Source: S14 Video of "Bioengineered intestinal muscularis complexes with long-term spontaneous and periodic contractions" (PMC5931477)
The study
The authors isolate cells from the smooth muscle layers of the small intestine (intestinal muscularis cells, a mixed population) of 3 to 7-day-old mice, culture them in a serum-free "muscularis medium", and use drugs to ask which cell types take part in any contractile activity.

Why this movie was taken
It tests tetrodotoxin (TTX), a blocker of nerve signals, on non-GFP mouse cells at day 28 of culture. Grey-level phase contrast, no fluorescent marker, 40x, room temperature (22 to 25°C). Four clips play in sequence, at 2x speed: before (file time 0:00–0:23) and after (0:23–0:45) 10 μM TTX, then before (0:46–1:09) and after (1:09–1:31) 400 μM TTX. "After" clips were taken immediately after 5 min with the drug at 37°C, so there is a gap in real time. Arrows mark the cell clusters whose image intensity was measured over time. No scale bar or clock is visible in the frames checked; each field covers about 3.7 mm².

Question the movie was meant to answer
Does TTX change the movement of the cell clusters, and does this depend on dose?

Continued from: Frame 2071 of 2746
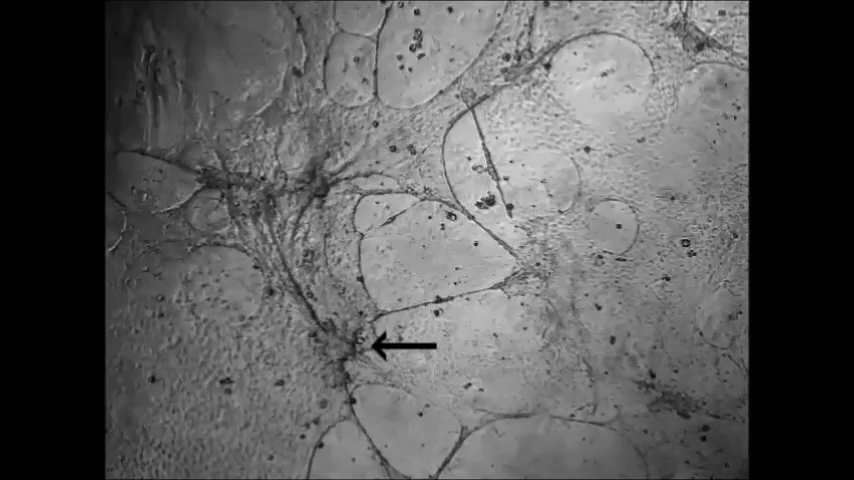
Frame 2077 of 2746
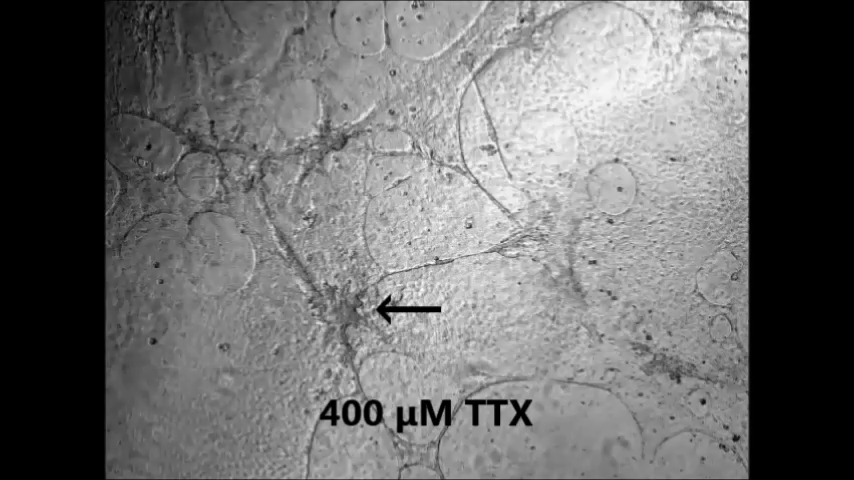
The muscularis network survives 5 minutes in 400 μM TTX at 37°C with its main cords, cell-free loops and straight-sided central corner in place, offset together because the dish was repositioned. This confirms that the last note caught the end of the baseline.

Measured against that corner, the dense knot lies roughly 0.05 mm farther out than in its drawn-in state, and the small loop beside it is open and round again, so this tissue is probably relaxed. The bundle to the arrowed cluster looks thinner, which fits lower tension, although changed focus and illumination could hide strands. The arrowed cluster still looks compact, but its density cannot be compared fairly with the baseline under this different illumination. Several loosely attached rounded cells have gone, probably washed off.

Nothing visibly contracts over the first 0.2 s or so of real time. Baseline beats came about 2.6 s apart, so this shows neither block nor persistence; renewed gathering of the knot would be the informative sign.

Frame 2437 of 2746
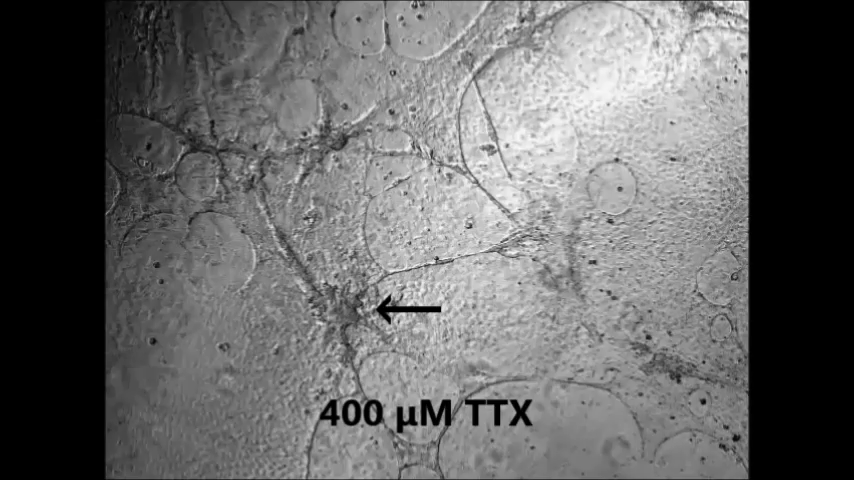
The muscularis network has lost its regular beat in 400 μM TTX, but not all of its movement. Over about 24 s of real time, in which the baseline would have given about nine contractions, the dense knot and the arrowed cluster make none, and the small loop beside the knot stays round. The cord along the central loop's rim, between the knot and the pointed corner, still twitches twice, near 10 and 14 s. It shifts by roughly 0.01 mm and then by half that, rising over 1–2 s and recoiling, and hardly tugs the knot. Before drug the same cord moved about 0.05 mm. Faint patches that emerge beyond the central corner persist without recoiling, so slow settling or focus drift is likelier than a beat.

Some muscle there can therefore still shorten and relax, which argues that the contractile machinery is not lost everywhere. The trigger, its spread between cells or most of the phasic calcium entry has probably failed, while the cords remain taut and attached.

Because 10 μM spared cycling in another field, TTX-resistant neuronal channels could be involved. Nav1.5, which gut smooth muscle expresses [PMC6629189], off-target calcium-channel block, or calcium chelation by citrate, if present in the vehicle, remain alternatives.

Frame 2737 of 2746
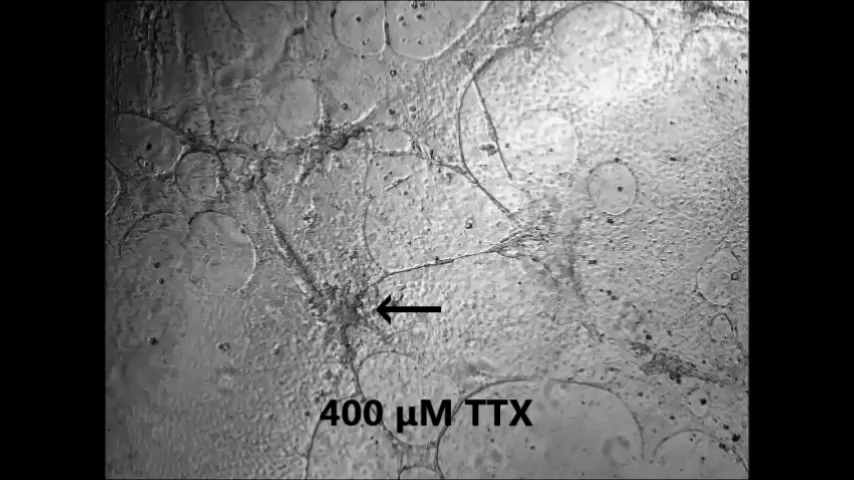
The muscularis network stays almost quiet to the end of the 400 μM TTX clip, with small local contractions surviving. Over another 20 s or so of real time the dense knot and arrowed cluster still show no beat. The cord along the central loop's rim twitches three more times, near 4, 9 and 15 s, by about 0.01 mm each. Near 12 s the far-edge cluster bunches up once, drawing neighbouring tissue inward by about 0.01 mm over 1–2 s and relaxing over several seconds. Before drug that cluster contracted nearly every beat, so here it is much slower, weaker and no longer led by the knot. The patches beyond the central corner fade while nearby cords stay fixed, which suits focus drift or slow settling.

With the previous span, that makes about 45 s without a knot beat, where the baseline gave 17, so chance is excluded. Isolated residual twitches at scattered sites suggest that some muscle or ICC can still fire, but that pacing or its spread across the sheet has failed.

Taken with cycling at 10 μM, this suggests a dose-dependent effect, but the doses were tested in different fields. It doesn't prove neuronal drive: resistant neuronal channels, Nav1.5 in muscle, off-target or vehicle effects all remain possible. Without washout or a vehicle control here, reversible block cannot be told from injury.

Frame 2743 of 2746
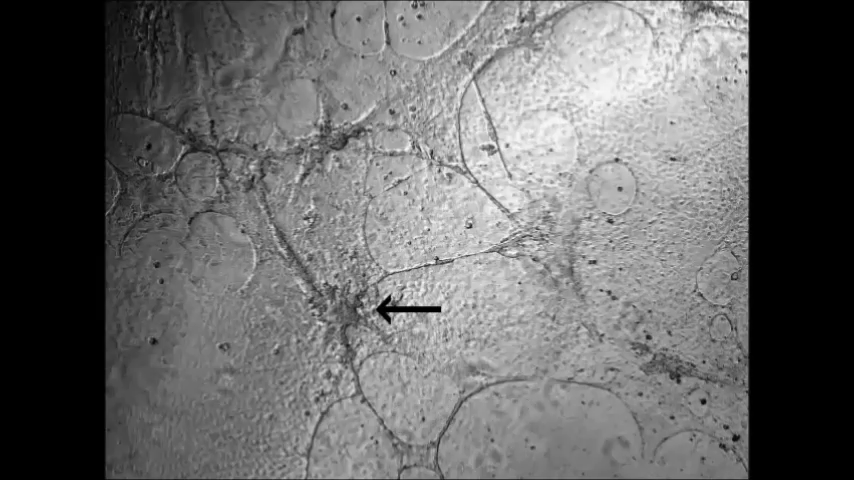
The muscularis network does not visibly move in its last 0.4 s or so of real time in 400 μM TTX. The arrowed cluster keeps its density, the knot and its round small loop stay at rest, and the loop walls below the cluster, now clear of the label, are intact and still attached. The interval is shorter than one pre-drug twitch, so it adds little beyond showing that the clip ends between the small local twitches.

The recording therefore closes on a sheet whose structure is preserved but whose coordinated beat has gone, leaving a few small, slow contractions at isolated sites. Calcium entry, or whatever triggers and spreads it, has probably failed over most of the sheet, while the anchored cords hold passive tension. The loss alone cannot tell whether neurons, ICC or muscle were the target. Calcium imaging, washout and a vehicle control would help separate lost excitation or coupling from failed contraction or toxicity.

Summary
Muscularis cells, at day 28, form a sheet of dense clusters, taut cords and cell-free loops that contracts spontaneously. In gut, ICC depolarization spreads to smooth muscle, where calcium entry activates myosin; neurons modulate this. Phase contrast cannot identify the driver here.

In the first field (file time 0:00–0:23), the arrowed cluster beats 17 times, about every 2.6 s of real time. A far cord shortens with a drifting phase, and a dark cluster at the other end of the arrowed cord sometimes pulls that cord back, while a three-armed junction barely moves. After 10 μM TTX (0:23–0:45), all three sites keep cycling; the arrowed cluster beats about 13 times, every 3.3 s, and is relaxed when the clip ends.

A second field (0:46–1:09) beats 17 times before drug, about every 2.6 s. Its knot and arrowed cluster contract together, and a far-edge cluster follows about 1 s later. After 400 μM TTX (1:09–1:31, about 45 s of real time), the knot and arrowed cluster stop. A rim cord still makes five small, irregular twitches of about 0.01 mm or less, and the far-edge cluster contracts once. Cords, loops and attachments persist.

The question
The movie answers largely. At 10 μM movement persists (frames 733, 1075, 1363), with a beat roughly 20% slower than baseline (61–697) and shortening of similar size; cooling after 37°C or handling could explain the slowing. At 400 μM the coordinated beat of the arrowed cluster is gone, despite a steady baseline (1435–2071), but small local contractions remain (2437, 2737). This supports a dose-dependent loss of movement, with TTX-sensitive neuronal firing not required for cycling. It does not show that resistant neurons drive it: Nav1.5 in muscle, off-target, vehicle or toxic effects could also stop it. In the authors' companion movie of intact muscle strips (S15 Video), beating continued at 400 μM, at a longer interval (about 4.2 s against 2.8 s before), so the dose does not stop all gut muscle; slower drug entry into thick tissue may contribute. Each dose here has one field, the fields differ, and there is no vehicle control or washout.

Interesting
1. The first field has at least three contractile sites. The arrowed cluster and a far cord about 0.8 mm away drift in phase, and a slower third cluster pulls the arrowed cord the opposite way, before drug and in 10 μM TTX (frames 61, 403, 697, 1075, 1363). They may be weakly coupled ICC or muscle pacemakers. Confidence: high for separate sites, low for the mechanism. Test: calcium imaging with ICC and muscle reporters, then gap-junction block or cutting the sheet between them.

2. In the second field one rhythm links the knot, the arrowed cluster (within about 0.3 s) and a far-edge cluster about 1.4 mm away (about 1 s later), which drops one beat near the end (1435, 1777, 2071). Spreading excitation or phase-locked pacemakers could explain this. Confidence: high for the lag, low for the cause. Test: calcium imaging to see whether a wave crosses the sheet, then gap-junction block.

3. In 400 μM TTX isolated sites still twitch, weakly and slowly, without the shared rhythm (2437, 2737). Pacing or its spread may fail before the muscle's ability to shorten. Confidence: high that small contractions remain, low for the explanation. Test: KCl or electrical stimulation in the drug, with washout and a vehicle control, while imaging calcium.

